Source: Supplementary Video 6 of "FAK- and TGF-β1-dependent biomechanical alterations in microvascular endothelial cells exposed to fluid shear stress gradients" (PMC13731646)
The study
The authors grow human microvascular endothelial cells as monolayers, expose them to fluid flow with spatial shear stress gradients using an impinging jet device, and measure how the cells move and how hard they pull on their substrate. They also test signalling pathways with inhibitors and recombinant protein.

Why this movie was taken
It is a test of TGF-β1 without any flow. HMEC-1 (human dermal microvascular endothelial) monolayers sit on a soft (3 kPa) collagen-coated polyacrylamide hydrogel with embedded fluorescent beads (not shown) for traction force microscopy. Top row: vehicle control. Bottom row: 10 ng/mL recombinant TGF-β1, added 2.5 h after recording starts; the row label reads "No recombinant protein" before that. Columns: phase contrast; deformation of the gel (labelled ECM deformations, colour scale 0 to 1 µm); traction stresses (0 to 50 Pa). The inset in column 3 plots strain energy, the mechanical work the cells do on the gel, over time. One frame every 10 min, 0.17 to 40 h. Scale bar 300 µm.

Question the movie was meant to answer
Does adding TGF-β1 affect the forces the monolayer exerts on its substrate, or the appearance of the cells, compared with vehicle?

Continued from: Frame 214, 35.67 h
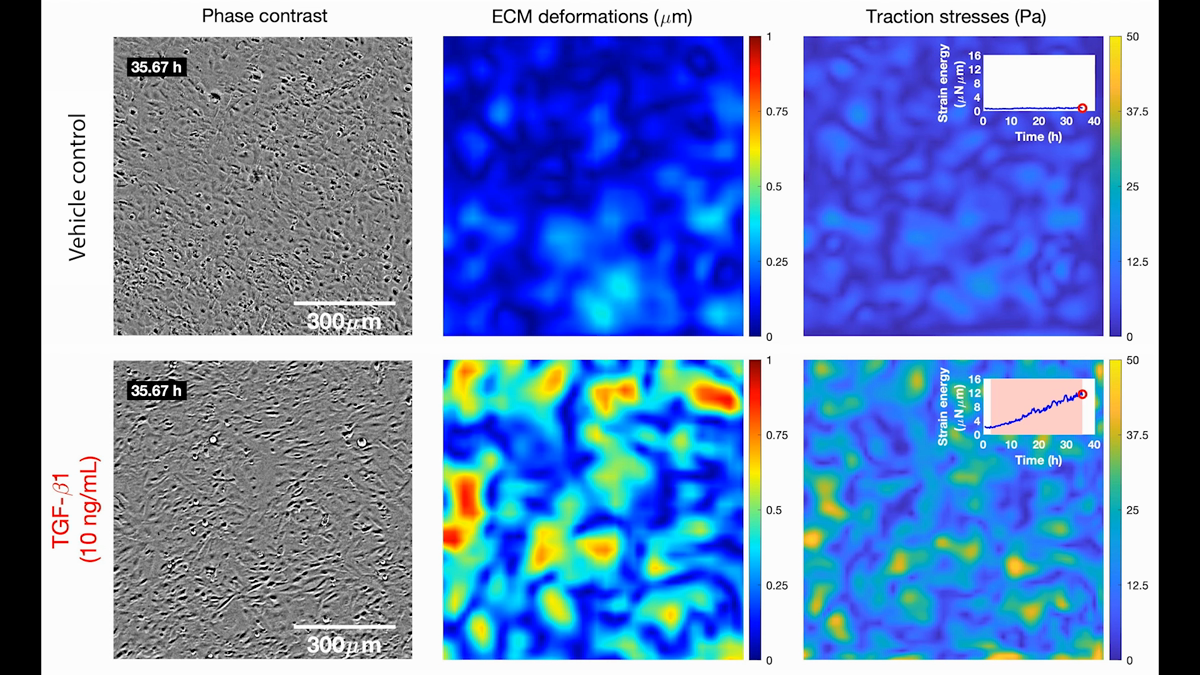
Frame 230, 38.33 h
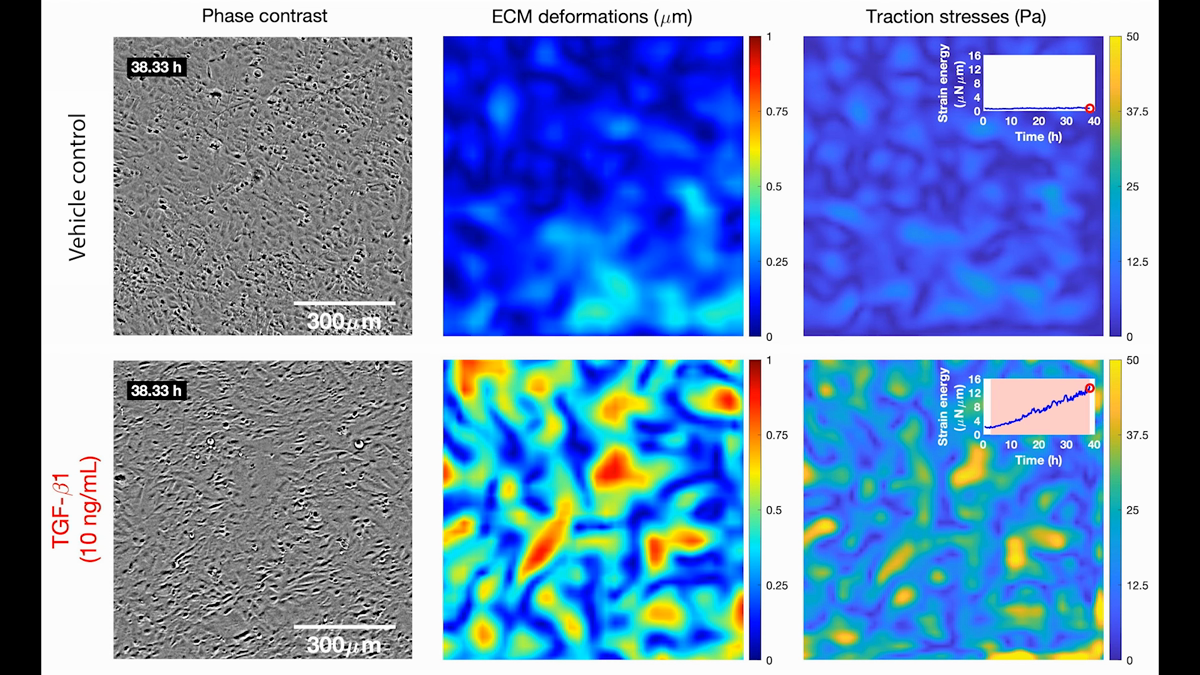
The TGF-β1-treated sheet is still gaining tension, reaching about 13.5 µN·µm nearly 36 h after the protein arrived. That is roughly six times its baseline, or about 2.5 times the average traction, with no sign of saturation. A strong strip lies along one field margin, but most of the gain is in the interior, where several sites now exceed 40 Pa.

The strong margin group releases after 36.2 h, while a central group builds over about an hour and displaces the gel by 0.9 µm or more from 37.5 h onward. The corner group persists throughout, and an oblique streak lengthens to nearly 0.9 µm. Treated cells thus combine lasting sites with turnover, probably by pulsing myosin on reinforced adhesions.

Control cells ease their lower cluster by 37.8 h and restore it to about 0.45 µm by 38.3 h, suggesting reversible pulling, though gel drift could contribute. Their energy stays near 1 µN·µm or below. Treated cells remain confluent, slender and streamed, while control cells look shorter and less aligned.

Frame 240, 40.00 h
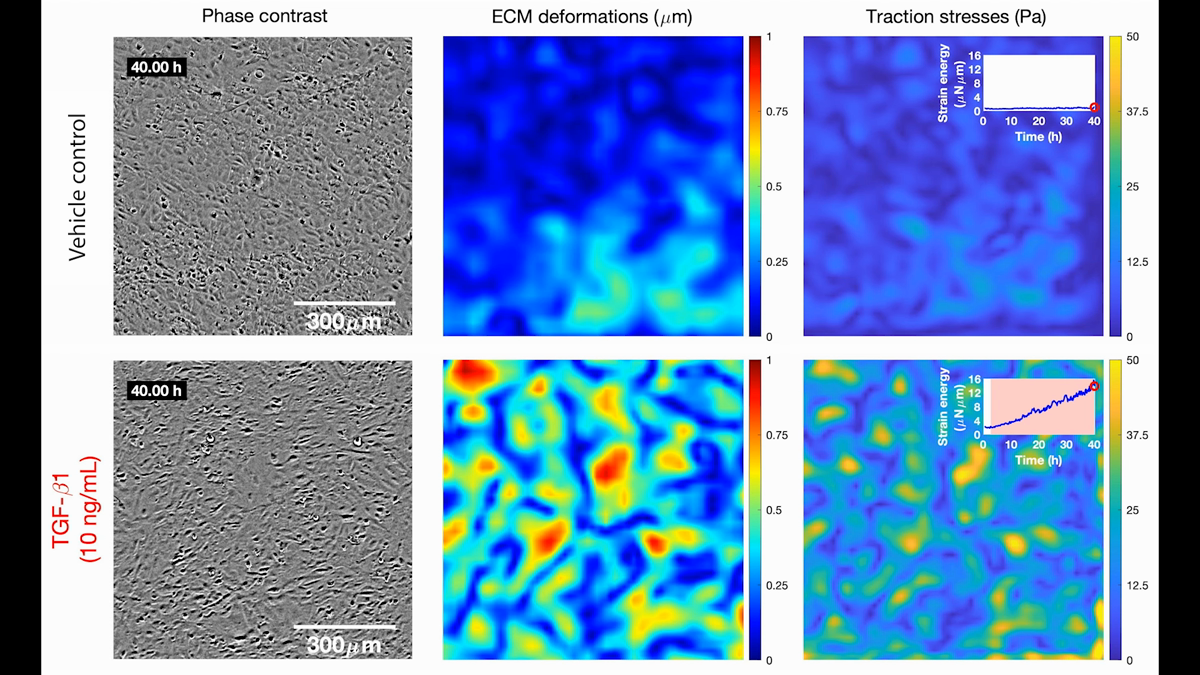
The TGF-β1-treated sheet is still gaining tension as recording ends, 37.5 h after the protein arrived. Strain energy peaks near 15.5 µN·µm at 39.7 h and finishes at about 14, six to seven times its baseline or about 2.6 times the average traction. The strip of intense traction along the field margin has faded since 38.3 h and the late gain lies in the interior, so it is not a margin effect.

Treated cells still combine lasting sites with turnover. The long-lived corner group weakens, while a group at the neighbouring corner takes over and strengthens to nearly 1 µm. The central group holds near 0.9 µm. The oblique streak shortens to a compact site within about half an hour and then tightens to nearly 1 µm at the energy peak.

Control cells ease their lower cluster by 39.2 h and rebuild it to about 0.55 µm by 39.7 h, their strongest pull yet, with energy only just above 1 µN·µm. Gel drift could contribute.

TGF-β1 thus raises contractility slowly and without saturating, which suits transcriptional remodelling but does not prove it. The sheets end up looking different: treated cells are slender and streamed along the axis they started with, whereas control cells have become shorter, more polygonal and poorly aligned. Both remain confluent.

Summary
Endothelial cells pull on their gel through myosin II, actin bundles and integrin adhesions, while junctions share tension between neighbours. Both sheets start confluent and weakly contractile: strain energy is near 0.75 µN·µm in the control and about 2.2 µN·µm in the other sheet, and holds steady before TGF-β1 arrives at 2.5 h. The treated sheet then shows no abrupt contraction. Its energy leaves its baseline range by about 5 h and reaches about 3.4 µN·µm by 8 h, about 7 by 18.5 h, 9.4 by 26.7 h and 14 to 15.5 in the last half hour, with dips and pauses but no lasting plateau. That is six to seven times baseline energy, or about 2.6 times the average traction. Pulling groups keep forming and releasing, but they become stronger, fewer and gradually longer-lived, and after about 31 h some last for hours. Control energy stays near 1 µN·µm, up slightly, despite a late local rise in gel displacement to about 0.55 µm. Cells in both sheets slow to about a third of their early speed. The molecular steps are not visible; Smad-driven remodelling or sustained RhoA activity could each explain the slow course.

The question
For force, the movie gives a clear answer within this pair of sheets: traction rises progressively after TGF-β1 but hardly with vehicle. The frames at 0.17, 8, 18.5, 26.7 and 40 h show it, as does the flat treated-sheet energy before 2.5 h. The field margin carries about its share of the work throughout, so the rise is not an edge effect. Another untreated static sheet in the same study rises by nearly half and then returns over 30 h, so the first few hours of gain could be drift, but the later gain is far larger. The treated sheet began stronger, and one field per condition cannot show reproducibility.

For appearance, the sheets diverge gradually. Treated cell bodies become roughly 15 to 20% more slender while keeping the alignment they started with. Control cells lose alignment, mostly after about 25 h, and end shorter and more polygonal. The difference at 40 h is therefore partly the control's change: treated cells do not take on the form that untreated cells adopt. In other HMEC-1 cultures, the same TGF-β1 dose gave about 15% more elongation, with 48 h treatments (PMC8879083). Both sheets remain confluent, and treated cells do not clearly become mesenchymal.

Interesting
1. Contractility keeps rising for 37.5 h. Treated cells may reinforce their own response through autocrine TGF-β or matrix deposition. The rise is clear; the feedback is a guess. TGF-β2 at 1 ng/mL for 24 h did not raise HMEC-1 traction in an earlier study (PMC6890669), so isoform, dose or timing may matter. Washing out TGF-β1 or blocking ALK5 at 12 or 24 h, with Smad and myosin phosphorylation measured alongside, would test whether continued signalling is needed.

2. Treated pulling sites become more persistent: the displacement pattern's correlation with itself an hour later rises from about 0.35 to 0.75. Adhesions may mature as myosin pulses upon them, but slower crawling in both sheets could do the same, and control sites also last longer late on. Umbilical vein cells given TGF-β2 also became less dynamic (PMC6890669). Live paxillin and myosin imaging at matched cell speed would separate the two.

3. TGF-β1 may hold cells in an elongated, streamed state that untreated cells leave as they settle. Greater tension could preserve alignment, or shape and tension could both follow from the same programme; confidence is moderate, with one field each. Lowering tension with a low dose of ROCK inhibitor during TGF-β1 treatment, while tracking cell shape, would distinguish them.

